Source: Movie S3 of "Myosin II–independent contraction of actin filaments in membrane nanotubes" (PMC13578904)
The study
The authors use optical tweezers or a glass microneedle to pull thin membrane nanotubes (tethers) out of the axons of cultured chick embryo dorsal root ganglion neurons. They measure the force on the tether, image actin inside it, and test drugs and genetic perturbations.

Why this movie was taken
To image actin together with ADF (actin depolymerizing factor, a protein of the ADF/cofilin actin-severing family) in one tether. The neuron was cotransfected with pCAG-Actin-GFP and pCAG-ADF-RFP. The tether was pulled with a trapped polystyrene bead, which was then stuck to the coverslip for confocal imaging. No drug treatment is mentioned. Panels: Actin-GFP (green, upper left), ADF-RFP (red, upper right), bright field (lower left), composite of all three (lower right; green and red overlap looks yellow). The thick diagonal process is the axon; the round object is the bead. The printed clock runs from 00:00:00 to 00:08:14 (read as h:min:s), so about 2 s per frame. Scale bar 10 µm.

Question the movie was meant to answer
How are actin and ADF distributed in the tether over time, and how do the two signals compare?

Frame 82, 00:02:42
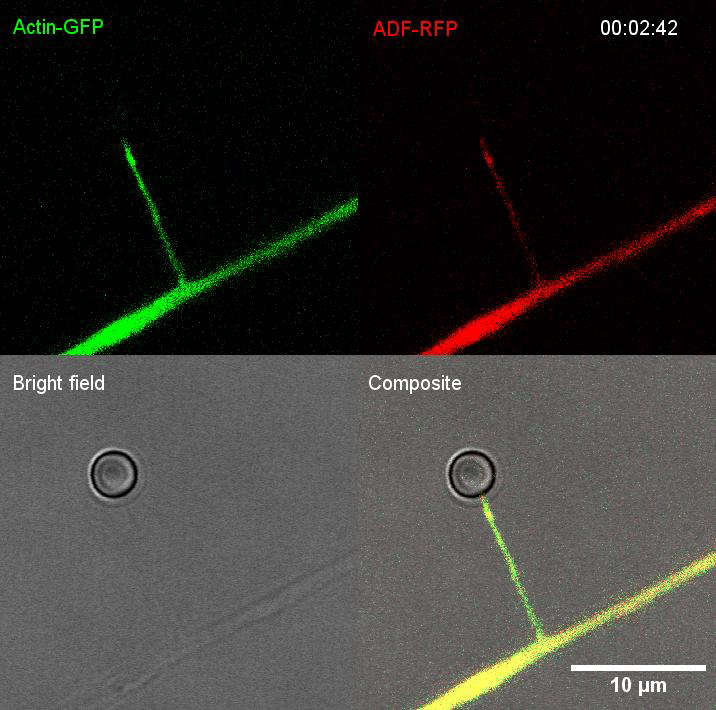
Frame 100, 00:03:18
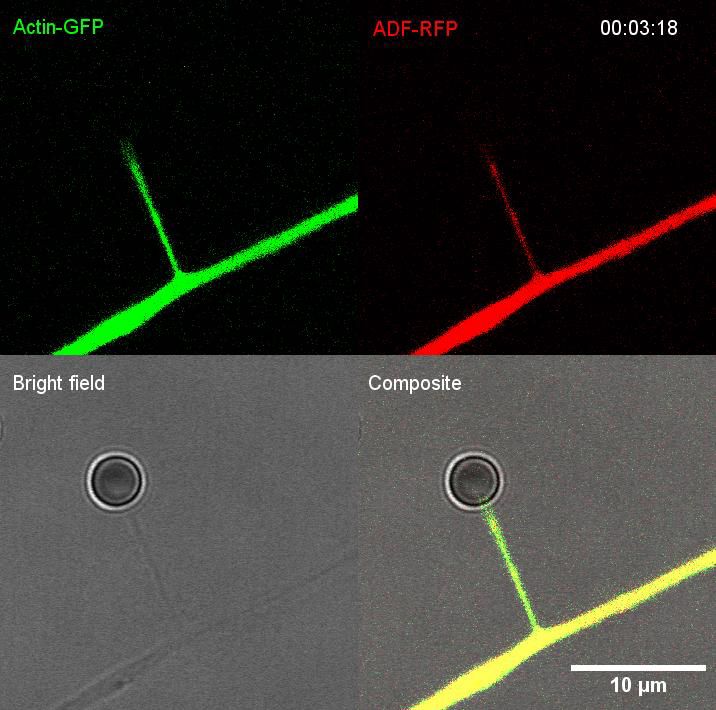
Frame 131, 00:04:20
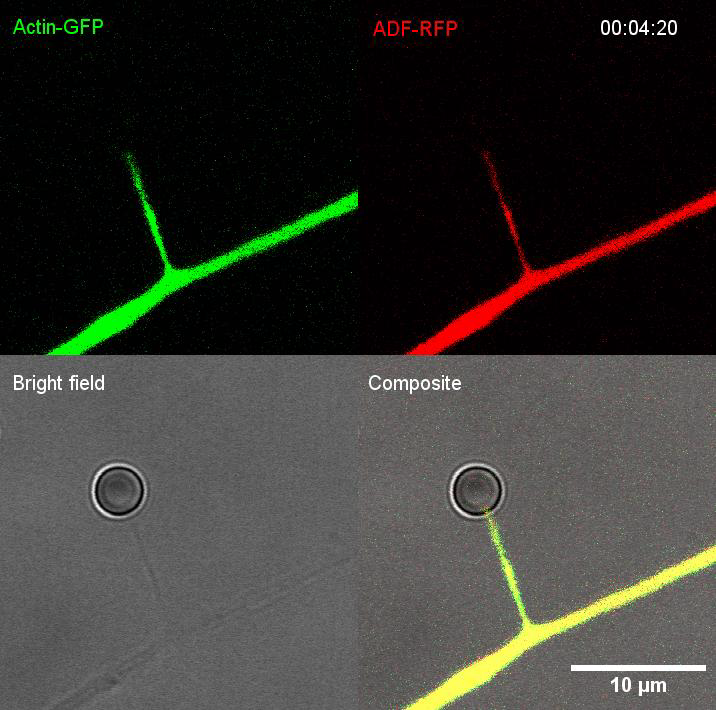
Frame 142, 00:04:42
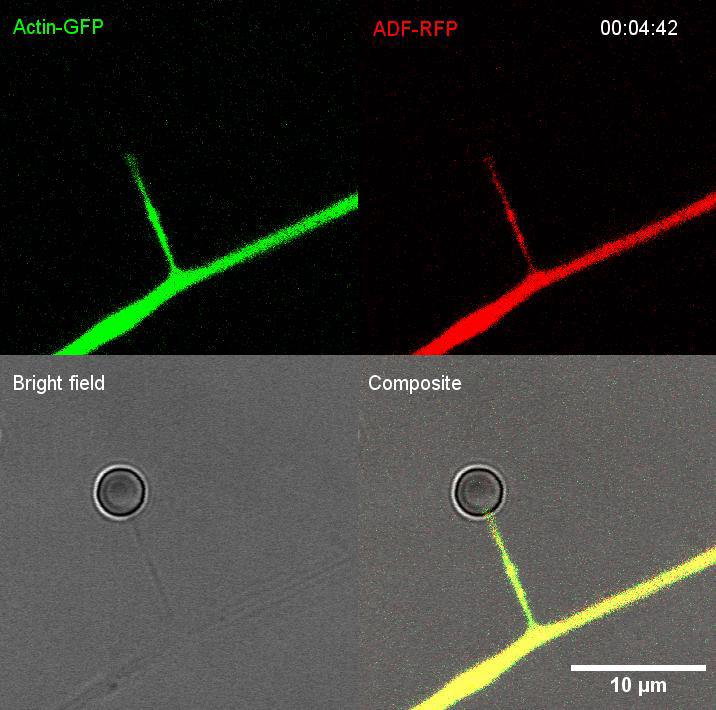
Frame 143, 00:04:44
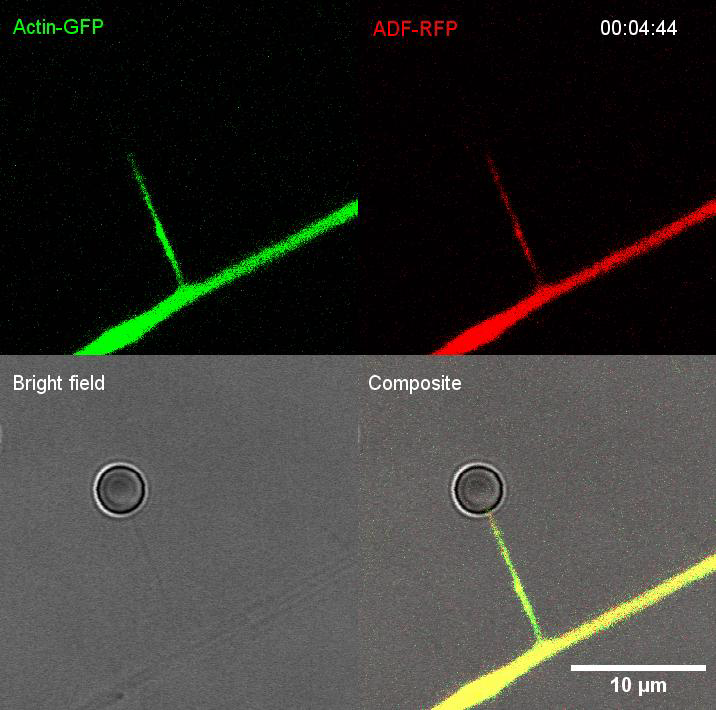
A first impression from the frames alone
Inward actin flow slows when the tether loads the axon and resumes after the load drops, like a motor-clutch. Seen: the bead-end cluster runs inward at about 6 µm/min (2:40-2:54). It slows to under 1 µm/min as the tether starts to shorten and bend the axon. The mid-tether cluster then stays about 4.5 µm from the junction for well over a minute while the axon is held bent. Within half a minute of the recoil at 4:44, clusters again move inward at about 2 to 5 µm/min. Known: in growth cones, retrograde flow slows when actin is coupled to a held adhesion and traction builds. Inference: tether actin may switch between free flow and a coupled, force-bearing state, so that one tether passes through slip, grip, stall and slip. The background does not mention this. It happens once, and focus changed near the onset.

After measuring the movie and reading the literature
Actin nearly stops flowing while the nanotube shortens
In the one shortening event of one pulled membrane nanotube, actin clumps that had been drifting toward the axon nearly stopped while the tube shortened and bent the axon, then drifted again after a sudden release, with most of the shortening on the side nearest the bead.

Two things could not be tested: force, because the bead was stuck to the coverslip, and repetition, because this movie holds one shortening event (1 of 1) and the other two movies give no load readout. The cause is therefore open.

What is seen is clear. Before the event a cluster at the bead end runs toward the axon at 6.5 µm/min and a mid-tether cluster at about 2-3. As the axon is drawn 2.1 µm toward the bead, both clusters slow (2 of 2), to 1.25 and 0.2 µm/min, and the mid cluster stays 5.2-5.6 µm from the axon centre for about 110 s. In one 2 s step the axon springs back 1.3 µm, against 0.08 µm for ordinary steps. Inward flow at 2-3 µm/min follows at once. Both colours agree, focus is unchanged at the recoil, and at matched positions loaded speed is about a tenth of unloaded speed. A refocus overlaps the onset.

The motor-clutch reading is partly supported. Something grips and lets go. But the stretch between mid cluster and axon, 46% of the length, gives 14% of the shortening, and at recoil actin out to about 4.4 µm from the bead moves with the axon. In the bead's frame the column is carried outward. This fits an axon-anchored column held near the bead, shortening or being reeled in on that side, better than a motor at the base. Closer to the bead my matching fails its own controls, so the site of release is inferred.

Some measurements count against me. In Movie S1, 2 of 2 tracked fronts also pause between runs, and speed shows no relation to actin at the tip (r 0.11 and -0.01). A stall need not mean load. Unloaded clusters here flow at 2-3 µm/min within 3-6 µm of the axon, which suits a base-pulling rival better than near-zero base flow would.

The source paper already says that retrograde flow appears only after actin detaches from the tip, when the pulling force vanishes. Movie S3 is used there for colocalisation; supplement figures S1, S2 and S5-S8 were viewed and none shows it, and the Fig. 4 image was unavailable. Stick-slip coupling of trapped beads to actin flow is known in growth cones, and retrograde movement after loss of the tip link is known in filopodia.

What is left as new is small: uneven shortening in a single event, with clusters that may not be fixed marks. Cluster tracking with a live force trace in many tethers would test it.

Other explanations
1. Base-pulling motor-clutch, 10-15%. For: unloaded inner clusters do flow at 2-3 µm/min 3-6 µm from the axon, faster than most near-base values in Fig. S5; this counts against the paper's near-zero base flow. Against: little shortening in the inner stretch; myosin II inhibitors leave force peaks (paper).
2. Pausing unrelated to load, 20%. For: Movie S1 fronts pause in 2 of 2 cases; speed does not relate to tip-zone actin (r 0.11, -0.01), and is only weakly lower when actin on the tip side is brighter (r -0.28, -0.33). So a stall alone is not evidence of load or tip attachment. Against: here its start and end match shortening and recoil.
3. Position-only slowing near the base (Fig. S5), 5-10%. Against: 0.2 against 2.9 µm/min at matched position.
4. Reel-in at the bead by a tip motor or end-tracking link: fits the outward-carried column equally well; not separated from outer contraction (overlaps with the best account).
5. Focus or drift, under 5% for stall and recoil; it may affect the onset (refocus frames 86-98).

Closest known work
Nearest: PMC13578904 (source, opened): same system, already states flow only after detachment. New here: one tracked event in Movie S3 with position-matched speeds and uneven shortening.
PMC3765355 (opened in part): apCAM beads in a trap on Aplysia growth cones couple to and rupture from actin flow (stick-slip). Same: grip, load, release, recoil. Differs: lamellar flow, which small loads are expected to perturb only weakly.
PMC6689027 (opened in part): filopodia on trapped beads; losing the formin tip link is followed by faster retrograde movement (84 against 31 nm/s). Same: release then flow. Differs: stopped by Y-27632, attributed to myosin II at the base.
PMC8960877 (opened in part): bead-pulled tethers fill with actin, coil, shorten and pull; retrograde transport about 150 nm/s. Differs: no stall and release tracking in the passages read.
Chan and Odde, and Bornschlögl et al., are cited by the source but were not found in search and not read.

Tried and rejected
My earlier statements that S1 pauses come with dim tip-side actin, and that all re-lengthening is exactly placed in the outer half, were too strong; a check shows no relation in S1 and cannot place the break within 5 µm of the bead. The 33-45% dimming at 40-100 px after recoil is not evidence of a break by itself, because c2 leaves part of that window. Focus and drift as sole cause: rejected by bead-referenced tracks. Position-only slowing: rejected by matched positions. Axon-edge motion in S1 and S2 as load readout: unusable. Time-smoothed profiles mix positions across the recoil, so unsmoothed frames were used.

